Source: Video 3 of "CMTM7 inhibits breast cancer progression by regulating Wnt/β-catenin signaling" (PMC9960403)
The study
The authors raise or lower CMTM7 levels in human breast cell lines and test proliferation, migration, invasion and Wnt/β-catenin signalling, in culture and in mice.

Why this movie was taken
It is the control group of a single-cell time-lapse migration assay in MDA-MB-231, a human triple-negative breast cancer line. Its companion movies show the same line transfected with either of two siRNAs against CMTM7. The exact control treatment is not stated (presumably a control siRNA). Cells were seeded in 24-well plates and scanned on a PerkinElmer Operetta CLS high-content imager once an hour for 14 h in total. One field is shown, with cells in grey on black; the contrast method is not stated and no fluorescent marker is named. Coloured outlines, dots and lines with arrowheads are software overlays: cells and their trajectories were identified automatically. The colours probably only tell objects or tracks apart; they are not explained. No clock or scale bar is visible in the frames examined.

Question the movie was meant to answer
How do individual control MDA-MB-231 cells move over the recording, as a baseline for comparison with CMTM7-siRNA cells?

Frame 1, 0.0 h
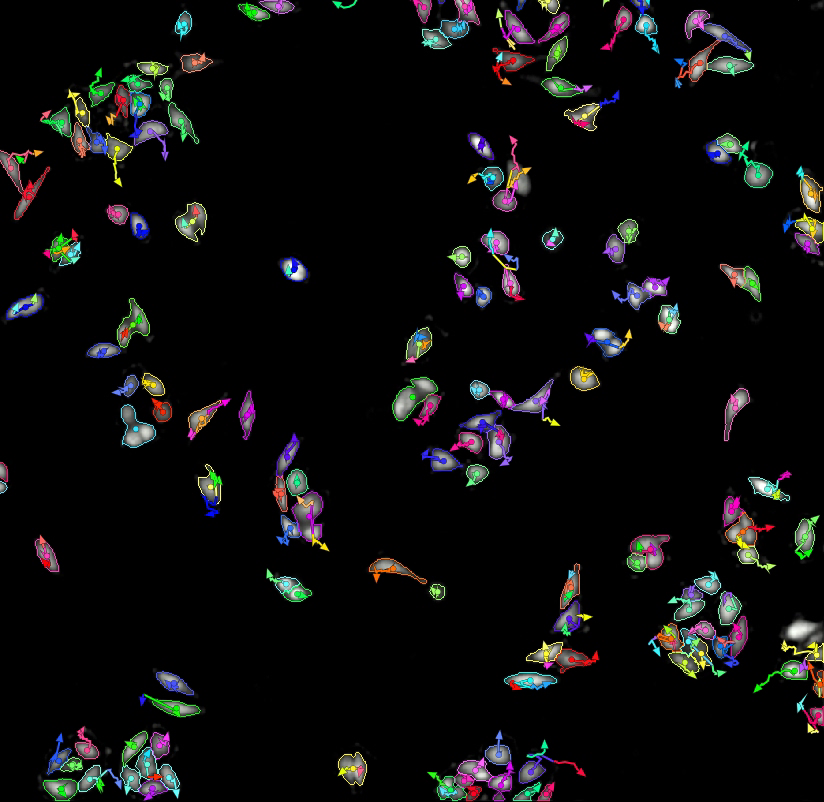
These are MDA-MB-231 cells, a mesenchymal-like breast cancer line known from other work to have little E-cadherin, so neighbours hold each other weakly and cells can move singly. Such cells typically crawl by pushing out an actin-driven front, gripping the substrate through integrins and pulling in the rear with myosin contraction. Without an imposed gradient or wound, each cell must choose its own direction, so the assay probes spontaneous motility. CMTM7 is a MARVEL-domain membrane protein. This group, presumably with normal CMTM7, sets the baseline for the knockdowns.

At the start, the population is sparse and uneven: loose clusters of a dozen or so cells lie among isolated cells with open substrate around them. Many cells are spindle-shaped or drawn into a single tail, consistent with front–rear polarity, while others are compact or round. Rounded, bright cells could be weakly spread, preparing to divide or dying; one frame cannot tell.

Trajectories already extend from the cells, so they probably show the coming paths, mostly short and pointing in many directions, rather than completed movement. Some outlines enclose several lobes and probably merge touching cells, so several arrows from one outline could reflect division, separation or tracking errors.

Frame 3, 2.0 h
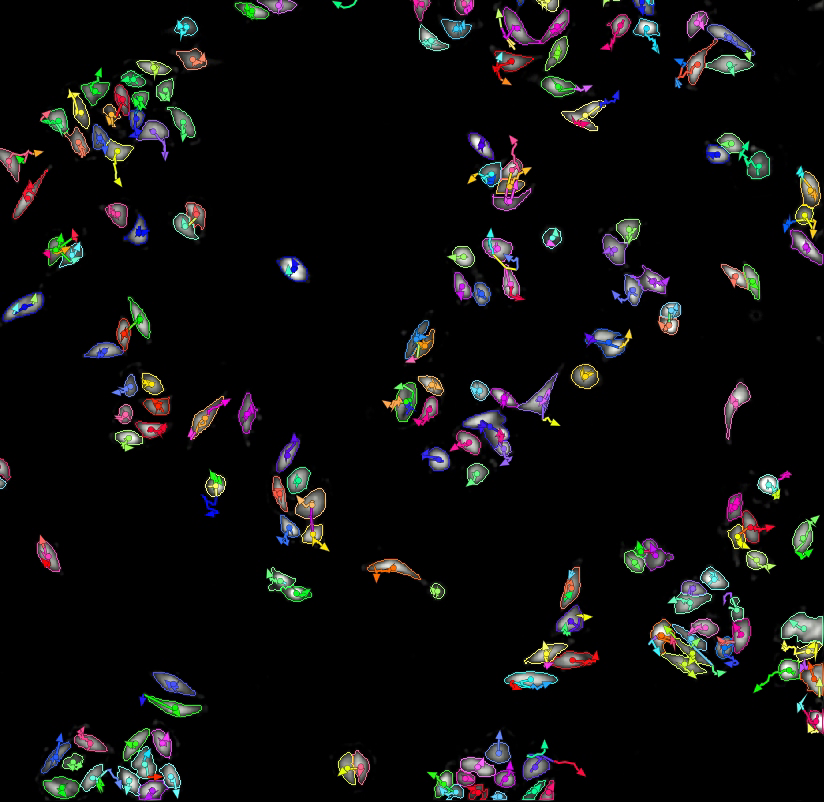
Over these two hours the cells mostly reshape in place: they shift by less than a body length, and neither the clusters nor the gaps are reorganised. Known migration mechanics would explain this as protrusions forming and collapsing before one front wins. A few spindle cells shorten thin tails, probably through myosin-driven rear retraction, while one long-tailed isolated cell keeps its tail and hardly moves, as if its rear were still anchored.

Two elongated cells, one bright one near the right-hand cluster and one isolated below the left-hand group, draw in their extensions and become round. Mitotic entry is a good candidate, since cells preparing to divide lose adhesions and stiffen their cortex, and their paths later branch; no division is visible yet, and detachment could look similar.

Several multi-lobed outlines now resolve into two or three cells, supporting the idea that they merged neighbours; some could be recent daughters. The arrows stay fixed as cells move, supporting precomputed paths.

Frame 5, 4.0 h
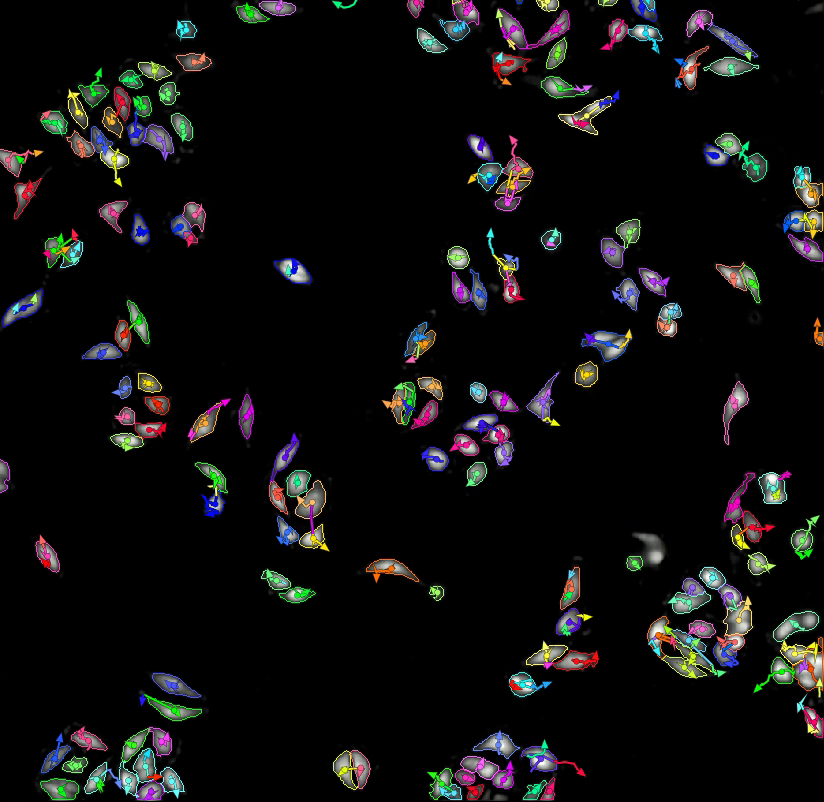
At least one of the cells that rounded earlier has now almost certainly divided. The isolated cell below the left-hand group becomes two adjoining bodies by 3 h; by 4 h the upper one is stretched out and the lower still compact, as daughters re-adhere and spread at different rates. This supports mitotic rounding over detachment for that cell, and its branching path as a lineage. Two cells at the upper right edge, one round at 3 h, are also pairs by 4 h. The bright round cell near the right-hand cluster lengthens by 4 h, perhaps starting to divide. A spindle cell at the lower edge of the central gap rounds within an hour and stays round, and another near the right edge rounds by 4 h; both may be entering mitosis.

Migration remains modest, with most cells reshaping in place. One right-hand cell sends out a long, thin extension, probably an exploratory protrusion. Nearby, a tight group of three lobes shows only a small compact cell and a faint, untracked crescent at 4 h. The crescent lies where a curved lobe lay at the start, so poorly resolved, overlapping cells are likelier than one cell moving quickly; partial lift-off remains possible.

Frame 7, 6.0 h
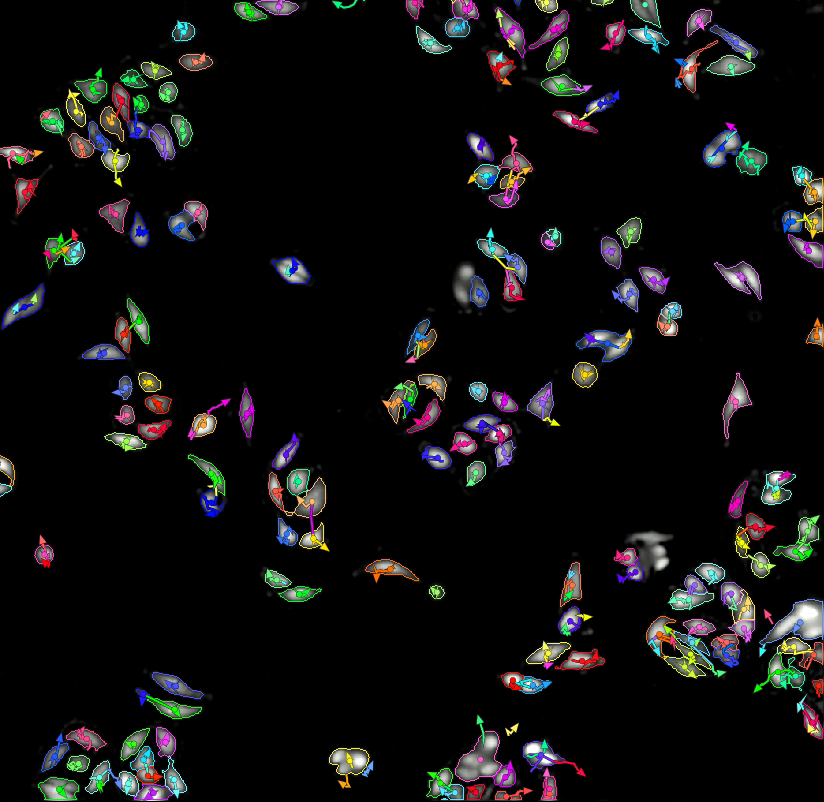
Division now accounts for much of the visible change. The cell that rounded at the lower edge of the central gap becomes two joined bodies by 5 h, and the pair is stretched out, still touching, at 6 h. The rounded cell near the right edge likewise becomes two-lobed, then elongates with a tail. The bright cell near the right-hand cluster is a two-lobed pair by 6 h, and a cell in the bottom cluster rounds by 5 h and is two-lobed by 6 h. This order fits mitotic rounding, cleavage and re-spreading. Two isolated spindle cells on the left round between 5 and 6 h, possibly to divide next. At the lower edge, an isolated pair that lay flat side by side at 4 h becomes one thick, lobed mass, as if both cells were rounding together.

The earlier daughters remain adjacent: the upper extends a longer tail while the lower stays compact, so re-spreading has produced little dispersal.

The blurred crescent stays put and becomes multi-lobed; the compact cell beside it is two by 6 h, so overlap and perhaps division fit better than movement. Similar blurred masses replace cells elsewhere; lifting or dying remain possible, and image processing may contribute, making tracks there unreliable. Most other cells barely move.

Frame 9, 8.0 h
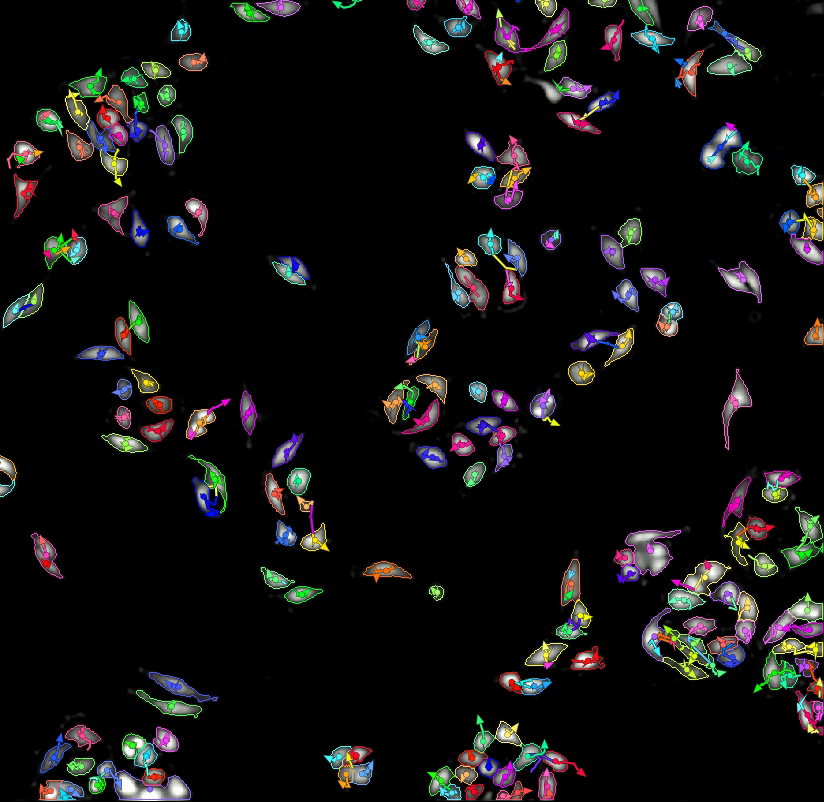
Division and re-spreading still outpace travel. Of the two isolated left-hand cells that rounded earlier, the one beside the left-hand group becomes two-lobed by 8 h, fitting cleavage. The other is elongated from 7 h; a single outline still encloses it, but a notch now divides it into two lobes, so it has probably divided too. The thick mass at the lower edge shows three bodies at 7 h and four by 8 h where two cells had lain, so both cells of that pair have probably divided within about three hours. A compact cell left of the right-hand cluster splits into two adjoining bodies between 7 and 8 h, and a cell in the upper-left cluster has probably divided. A triangular cell beside the central cluster draws in its corners and rounds by 8 h, probably entering mitosis.

The lower of the first daughters finally elongates alongside its sister; new adhesions and renewed polarity probably drive this, yet the pair stays together.

Several blurred masses resolve into intact cells, including three near the centre, favouring overlap or image processing over death there. The crescent remains unresolved. Most other cells hardly move, so these shape changes bring little dispersal.

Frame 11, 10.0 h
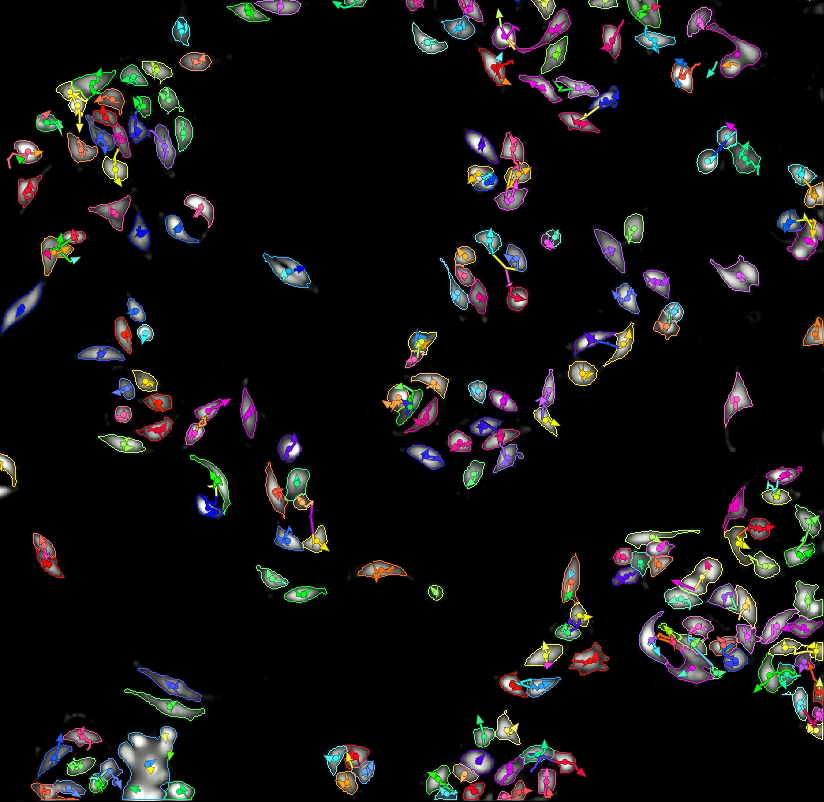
The control cells keep cycling through mitosis while barely travelling. The cell that rounded beside the central cluster at 8 h becomes two bodies by 9 h, both elongated by 10 h, so its rounding was almost certainly mitotic; myosin-driven cleavage and rapid re-adhesion probably underlie the change. The two-lobed cell beside the left-hand group likewise becomes two stretched, adjoining cells, and the notched, isolated left-hand cell is outlined as two by 10 h. In the upper-left cluster, an elongated cell rounds by 9 h and appears as two bodies at 10 h, probably another division.

More cells may be entering mitosis. In the group above the central cluster one cell has rounded by 9 h and stays round; two spindle cells lying side by side just above the cluster give way to a compact body with a thin tail; and an isolated spindle cell near the left-hand group rounds at 10 h. A spindle cell within that group rounds at 9 h and shows two bodies at 10 h.

The multi-lobed mass that included the crescent resolves by 9 h into a thin spindle cell and several compact ones, more than entered it, so overlap with division is likelier than death. At the lower left, bright cells instead merge into a blurred mass whose tracks are unreliable. Most neighbours remain together.

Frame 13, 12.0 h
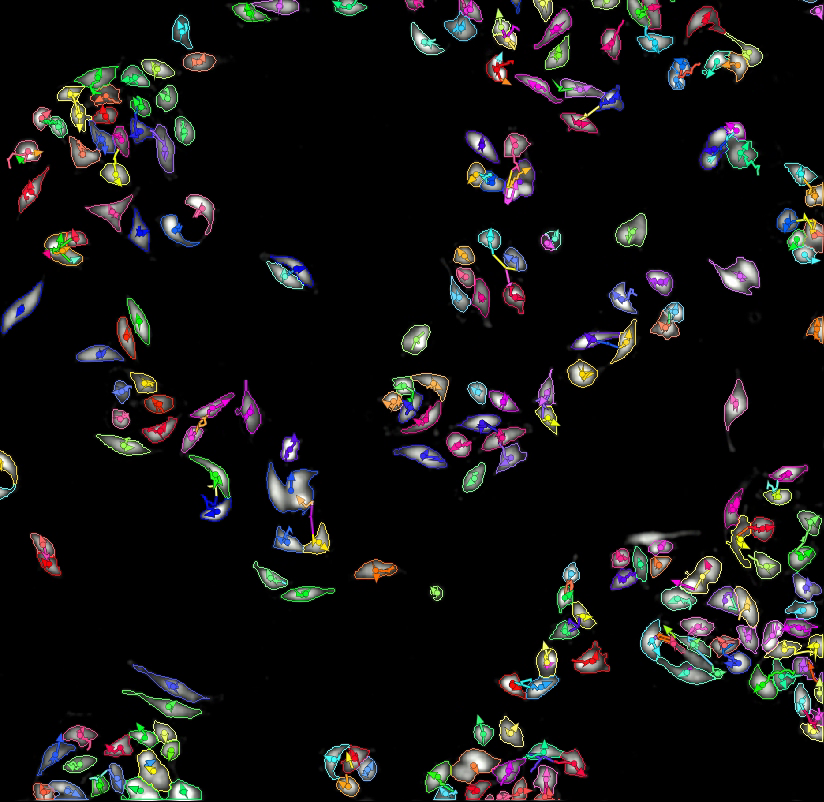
Mitosis continues to reshape the control population faster than crawling disperses it. The spindle cell just left of the right-hand cluster rounds by 11 h and becomes two adjoining bodies by 12 h, fitting rounding and cleavage within about two hours. A compact cell beside the upper-left cluster likewise becomes two, as does a cell near the top edge. The isolated cell that rounded near the left-hand group is notched at 11 h, perhaps as it cleaves.

Rounding and even doubling prove imperfect guides to division. In the left-hand group, the spindle cell that had become two bodies by 10 h is a single smooth spindle again at 12 h, with no cleft visible; failed cleavage with re-fusion, aligned daughters or a missed boundary could each explain this. The rounded cell in the group above the centre shrinks to a small remnant at 11 h and returns larger at 12 h, too abruptly for its outline to be trusted.

Two pairs seem to round together. The pair just above the central cluster is one bright, compact body at 11–12 h, and right of the centre a spindle cell vanishes at 12 h as its neighbour broadens and thickens; joint rounding or overlap fits both. The lower-left blurred mass separates into compact cells, while two cells below the left-hand group merge into another blur. Most other cells keep their places.

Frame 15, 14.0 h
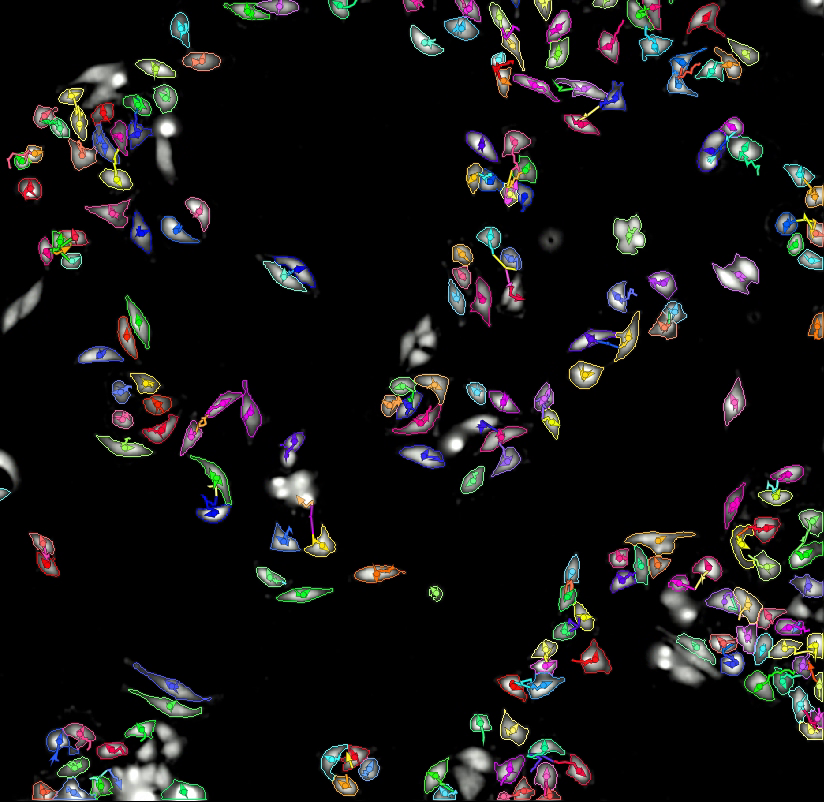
The control cells finish much as they began, with changes of shape and division outweighing travel. The isolated spindle cell at the right, whose long tail was only a faint strand at 12 h, has lost it by 13 h while its body hardly moves. Beside the upper-left cluster, a curved cell draws in the arm reaching its neighbour by 13 h. Both fit release of adhesions followed by myosin-driven retraction.

Mitosis continues. A rounded cell left of the upper-left cluster becomes two by 13 h, as do a cell near the top edge and the lower spindle cell left of the right-hand cluster, which had rounded by 12 h. Another spindle cell beside the upper-left cluster rounds by 13 h and stays round, possibly entering mitosis. The pair that had merged just above the central cluster is two lobed bodies at 13 h and four at 14 h, and the thickened mass right of the centre has four lobes at 14 h; in each, two neighbours probably divided almost together.

Other blurred, untracked masses appear at 14 h across distant groups. Such simultaneity favours a limit of segmentation or tracking at the last time point over widespread death. A small round cell above the centre leaves only a faint ring, so it may have detached or died.

Overall, this baseline is weak dispersal alongside continuing proliferation, with track branches partly reflecting divisions and segmentation errors.

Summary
These control MDA-MB-231 cells crawl without an imposed gradient or wound, so each sets its own direction. Known mechanics are actin-driven protrusion, integrin grip and myosin-driven rear retraction. Here, those steps mostly appeared as changes of shape in place. At 0 h, spindle, tailed and rounded cells lay in loose clusters and as singles; by 14 h the clusters and most gaps remained.

Division produced much of the visible change, and the area covered by cells rose by about half, from roughly 12% to 18% of the field. Cells shortened and rounded, became two adjoining bodies, then spread and elongated again, as expected when cells release adhesions, cleave and re-adhere. The isolated cell below the left-hand group had divided by 4 h, a cell at the lower edge of the central gap by 5–6 h, and the triangular central cell between 8 and 10 h. Daughters usually stayed close. Some cases stayed unclear: a spindle cell in the left-hand group rounded, showed two bodies at 10–11 h and was one spindle again from 12 h. Blurred masses probably reflect overlap, divisions in progress, or segmentation and image processing, although some death is possible. Earlier tracking work found that MDA-MB-231 cells can overlap vertically around division, which delays its detection and breaks tracks (PMC4049640).

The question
Most control cells moved weakly and without a shared direction, making short, winding paths. Of 61 cells that could be followed throughout, fewer than half of those present, the median net shift over 14 h was about a quarter of a body length and none exceeded one body length; the average direction was close to zero. Faster cells are the likeliest to be lost from such a count, and a minority did follow longer drawn paths. Cells reach path ends that were drawn in advance, supporting precomputed trajectories.

The movie answers the question partly. It clearly shows the character of baseline motion, but gives no absolute speeds without a scale or track data. Division, merged outlines and lost tracks, plain at 14 h, could distort measurements. Followed the same way, 9 of 58 and 3 of 72 cells exceeded a body length in the two siRNA fields, so the control looks the least mobile; one field each cannot separate CMTM7's effect from variation in density or seeding.

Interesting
Sisters often stay together despite weak adhesion in this line, which lacks classical cadherins (PMC2656544). The first daughters still touch at 14 h, whereas the pair beside the left-hand group has moved slightly apart. Slow repolarisation or residual midbody bridges could explain this. I am fairly confident of the proximity but not the cause; membrane and midbody imaging, with bridge cutting, would test it.

Adjoining cells may divide nearly together. The isolated lower pair becomes a thick mass at 5–6 h and four cells by 8 h; pairs just above and right of the centre seem to round together and show four lobes at 14 h. If such neighbours are sisters, similar cycle lengths would explain it, as seen in sisters of many cell types (PMC7018508), but their births were not recorded. My confidence is good for the lower group and moderate for the others, because overlap could hide cells. A nuclear marker with a cell-cycle reporter and lineage tracing would decide.

Tail release can be uncoupled from travel. The isolated right-hand cell keeps a long tail through 9 h; it is only a faint strand at 10–12 h and gone by 13 h, with little displacement. A stubborn rear adhesion may finally have failed without a dominant front. The retraction is clear, the mechanism speculative; paxillin and actin imaging, traction measurements and mild myosin inhibition could test it.

